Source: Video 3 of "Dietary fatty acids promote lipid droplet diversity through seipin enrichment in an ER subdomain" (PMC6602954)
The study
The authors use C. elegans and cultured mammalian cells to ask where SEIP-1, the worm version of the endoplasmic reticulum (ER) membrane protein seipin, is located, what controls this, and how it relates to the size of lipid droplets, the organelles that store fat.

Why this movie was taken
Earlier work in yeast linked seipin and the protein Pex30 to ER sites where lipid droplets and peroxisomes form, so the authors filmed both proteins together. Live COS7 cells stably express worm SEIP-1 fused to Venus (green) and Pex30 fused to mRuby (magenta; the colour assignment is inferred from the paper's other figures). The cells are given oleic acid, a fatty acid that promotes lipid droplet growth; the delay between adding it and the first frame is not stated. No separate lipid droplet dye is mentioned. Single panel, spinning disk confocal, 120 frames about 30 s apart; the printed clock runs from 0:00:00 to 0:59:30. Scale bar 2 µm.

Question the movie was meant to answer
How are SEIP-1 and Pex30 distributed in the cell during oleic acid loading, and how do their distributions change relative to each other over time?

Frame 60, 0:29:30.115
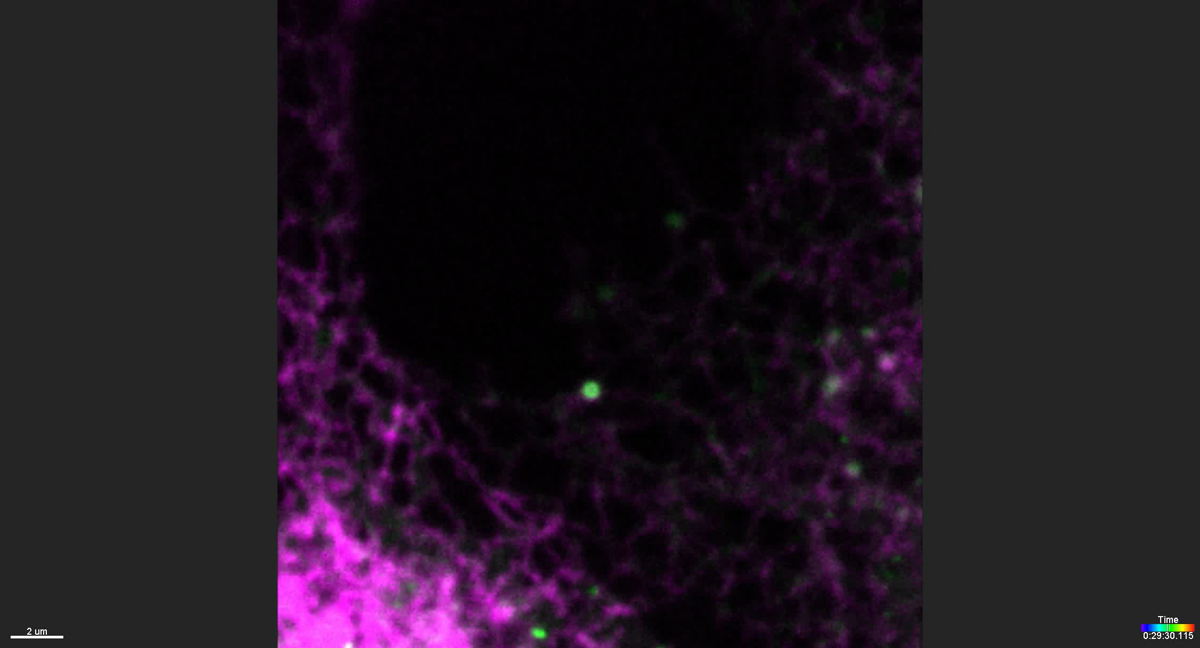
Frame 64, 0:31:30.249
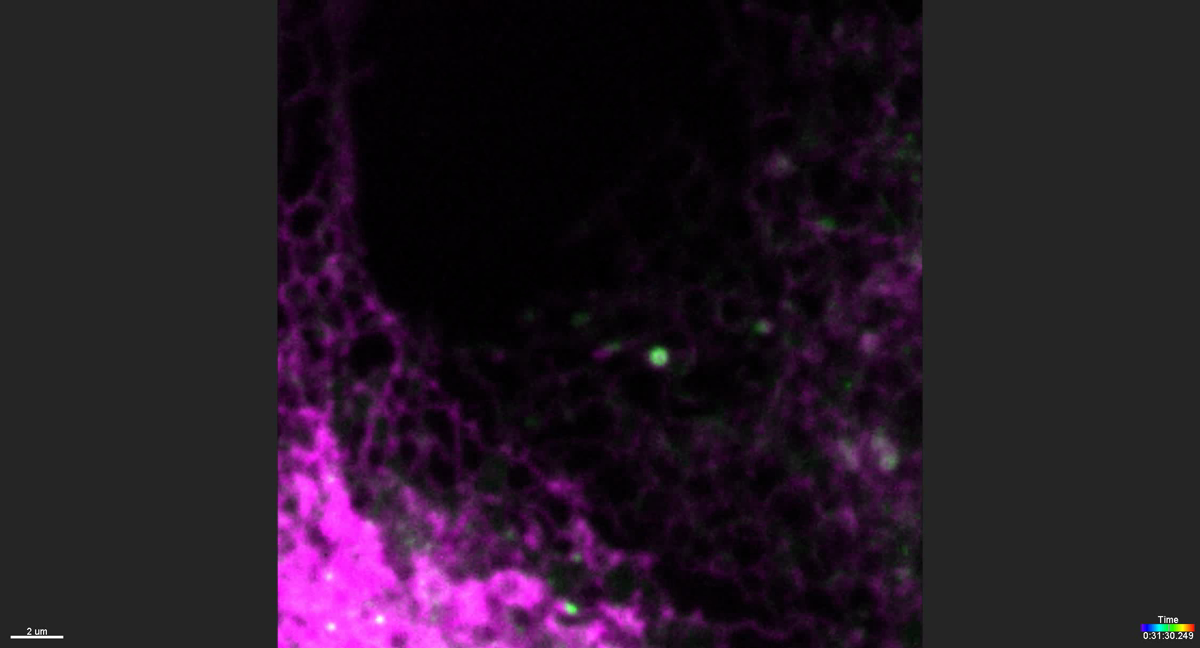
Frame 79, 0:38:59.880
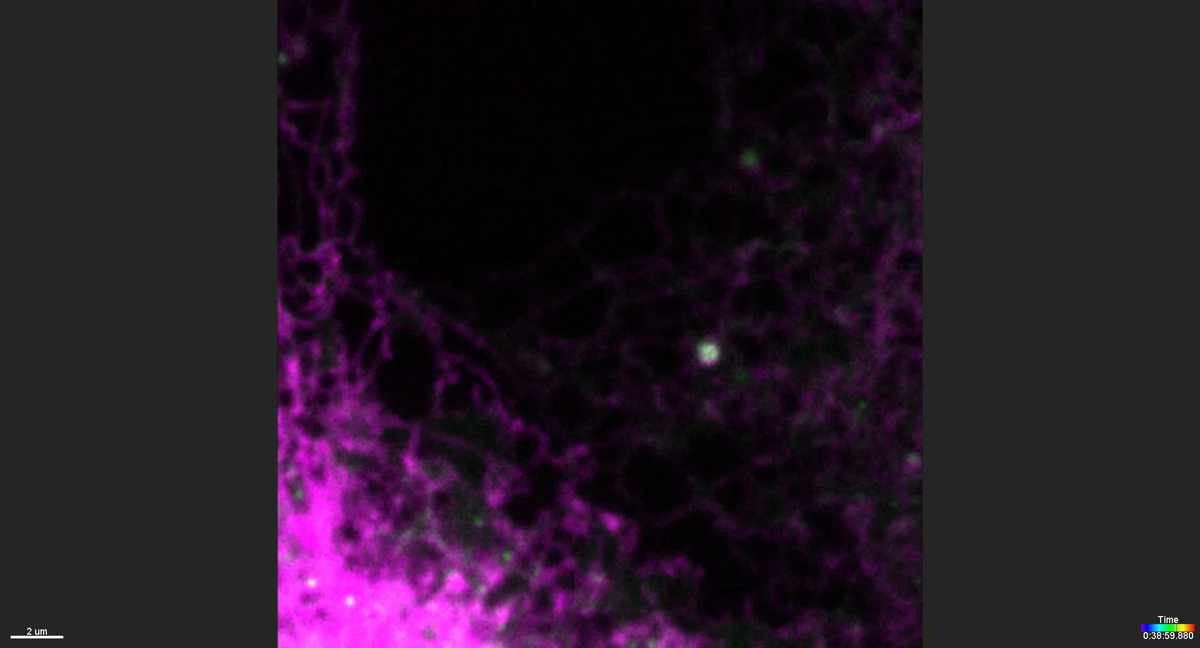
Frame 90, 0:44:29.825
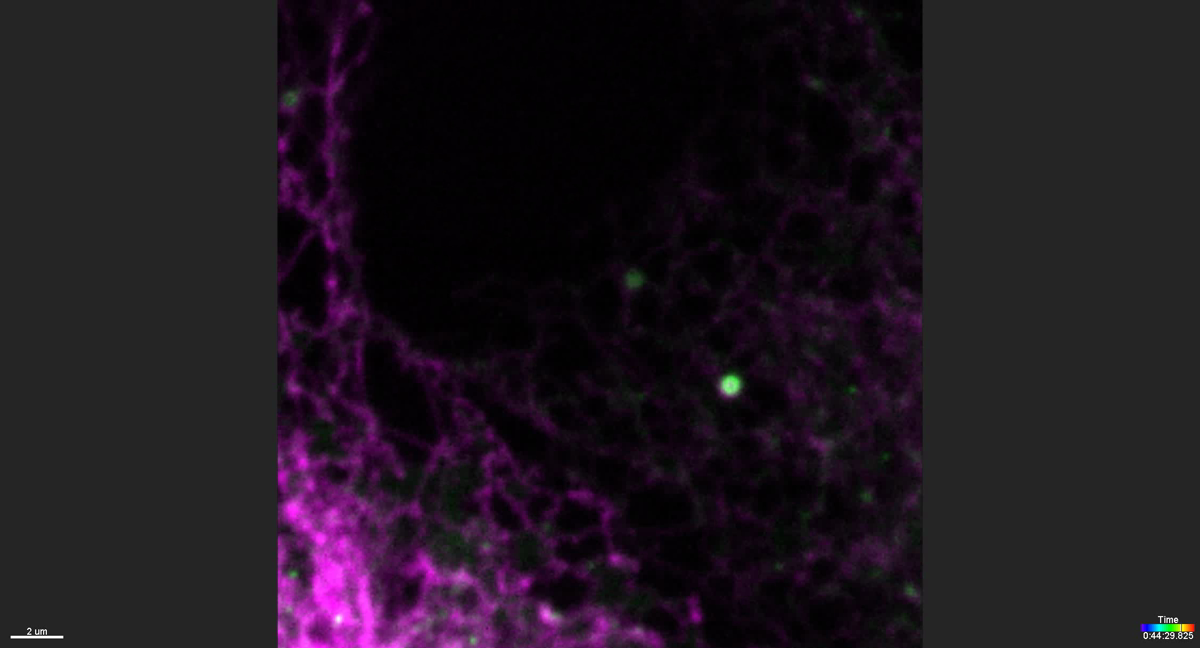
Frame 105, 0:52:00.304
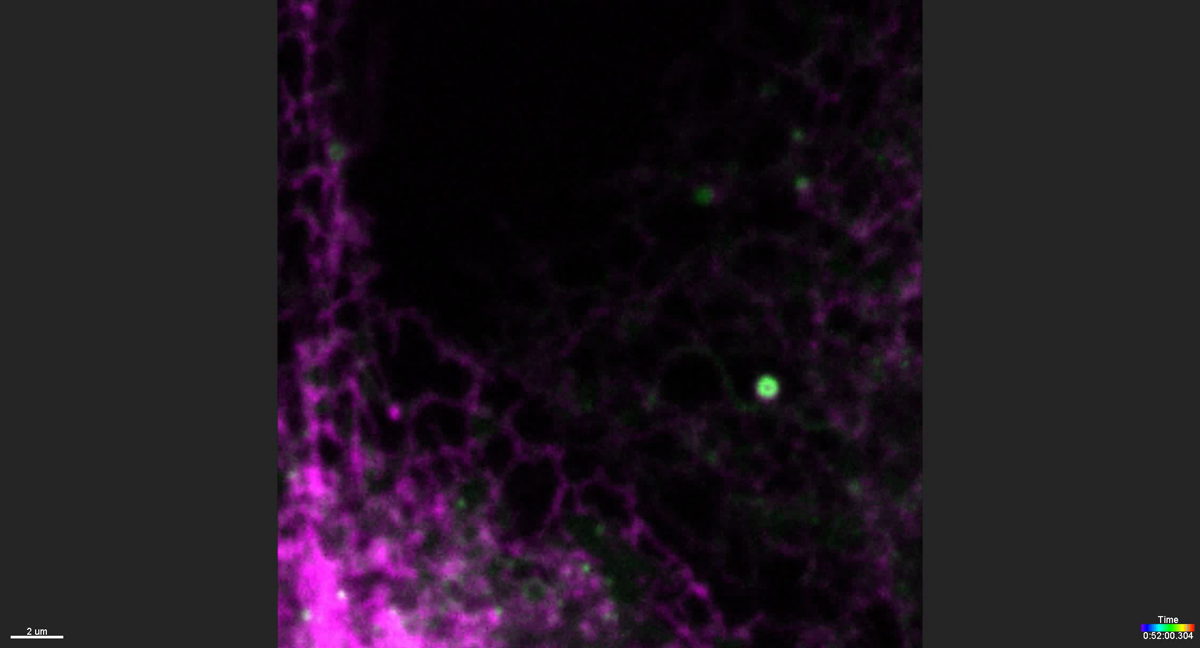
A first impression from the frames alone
Pex30 keeps a steady share at the shell while mesh Pex30 fades. By the notes' measurements, Pex30 in the mesh falls to about 40% of its starting level, yet Pex30 at the shell rises in step with SEIP-1. A passing tubule should fade with the mesh, so the frames suggest net Pex30 gain or retention at the shell. A bright SEIP-1 focus with almost no Pex30 (about frames 54-62) argues against simple colour leakage. Inference: a lasting Pex30 pool belongs to the shell's membrane and grows with its area. This may be the closest the movie comes to a shared droplet-forming domain.

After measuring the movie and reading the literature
Pex30 persists around one growing fat droplet
At one SEIP-1-ringed fat droplet (1 shell in 1 movie), the Pex30 signal held steady or rose slightly while Pex30 in the surrounding ER faded by about 40%, and the source paper already shows both proteins building up at this same shell.

Tests that would settle this finding are missing: no bleaching control, no ER membrane marker beside Pex30, no FRAP, no single-label cells. The one replication that could be run failed. What follows concerns one shell in one movie.

Seipin helps fat droplets form at the ER, and in yeast Pex30 marks such sites. Here one SEIP-1 focus swells into a small shell during oleic acid loading. The first reader saw Pex30 there keep a steady share of SEIP-1 while the mesh fades.

That is partly right. From frame 61 to 120 SEIP-1 at the shell rises by about a fifth, Pex30 holds or rises slightly (+5.1, interval 1.5 to 8.6, on about 21), and nearby mesh Pex30 falls to 0.6. The share has no trend (-0.02, interval -0.11 to 0.07). But after frame 71 Pex30 does not measurably rise while SEIP-1 does, the share varied from 0.13 to 0.62 earlier, and which protein grows faster depends on the aperture. "Holds while the mesh fades" is safe; "rises in step" is not.

A constant ratio is what leaked colour would give. Two bright SEIP-1 foci argue against it: frames 1-3, with red 0.18 of green, and about frames 56-63, mostly without red of its own, though not in every frame. The shell is near 0.5, and subtracting any leak up to 0.35 leaves the same late/mid ratio, 1.17-1.25. Chance overlap with tubules is ruled out by random windows.

Net arrival of Pex30 is inference: it needs the mesh to dim by bleaching (both cells dim) and the shell to bleach as fast. A lasting pool, growth with area, and Pex30 rather than membrane in general are untested. PDI shows no evident ring in Fig. 3a, but PDI is luminal and that is not a membrane control. The left-edge shell stands above its mesh null in only 2 of 31 frames. Neither other movie has Pex30.

The paper already has the essence. Its text reports co-enrichment, SEIP-1 first, and Supplementary Fig. 8c follows this very shell, stating that both signals become enriched over time; Fig. 8b shows Pex30 rings round dyed droplets. Yeast papers had linked Pex30 sites to mature droplets and to seipin. Left over is a rough number from one shell: useful for planning an experiment, of low interest as a discovery. Next: many shells, with a membrane marker and bleaching controls.

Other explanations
(1) More ER membrane at the droplet, so any ER membrane protein would show it. Not excluded: Pex30 labels the whole mesh and no ER membrane marker was co-imaged. In Fig. 3a the ER marker PDI shows no evident ring in the SEIP-1 inset, but PDI is luminal, the cells are fixed and it was judged by eye. 25-30%; it can coexist with the best explanation.
(2) Venus leakage or display mixing explains all the shell red. For: a constant share is what leakage predicts. Against: low-red foci, early share changes in the same object and the leak scan. About 5% for all of it; 0.2 of green was removed as mixing.
(3) Chance overlap with tubules or the companion spot. Explains transient peaks (frames 41, 79), not the sustained level (random windows). About 3%.
(4) Slower bleaching at the shell, or growth into the focal plane. Untested; would remove the net-gain claim but not Pex30's presence. About 20%.

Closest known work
Nearest: PMC6602954 (source, opened). Same shell, same co-enrichment. Left over: the number for the late share and the comparison with the fading mesh, in one shell.
PMC6063926 (opened, passages): yeast Pex30 marks nascent droplet sites and about 70% of droplet-marker puncta stay associated; Pex30-like MCTP2 marks droplet sites in COS7. Differs: percent association, not one shell's signal over time.
PMC6063905 (opened, passages): Pex30 cooperates with seipin and builds up near droplets when seipin is missing. Differs: yeast, mutants.
PMC8374871 (opened, passages): newly formed organelles often stay at Pex30-marked ER sites; Pex30 acts in droplet formation without its relatives. Differs: yeast, no growing shell.

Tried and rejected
Left-edge shell as a second case: withdrawn. A first pass gave Pex30 up to 5.0, but against a local mesh null only 2 of 31 frames stand out.
Counting other SEIP-1 foci: 78 of 96 low-background detections have R/G above 0.26 (22 of 25 after frame 60), but detections repeat the same objects and mesh overlap was not removed, so it is not used as support. The same count means low-red foci are the minority.
Total leakage: rejected. Misregistration: corrected. Chance overlap: rejected.
Frame 54-64 focus integral (M/S 0.74): goes against the leak argument at face value; set aside because the wide window includes bright neighbouring mesh, and the focus peak was used instead.
The dim upper-right shell: tracker jumped.
First tracking lost the focus before frame 13; identity across frames 12-13 (a jump of about 90 px) rests on the paper's arrows.

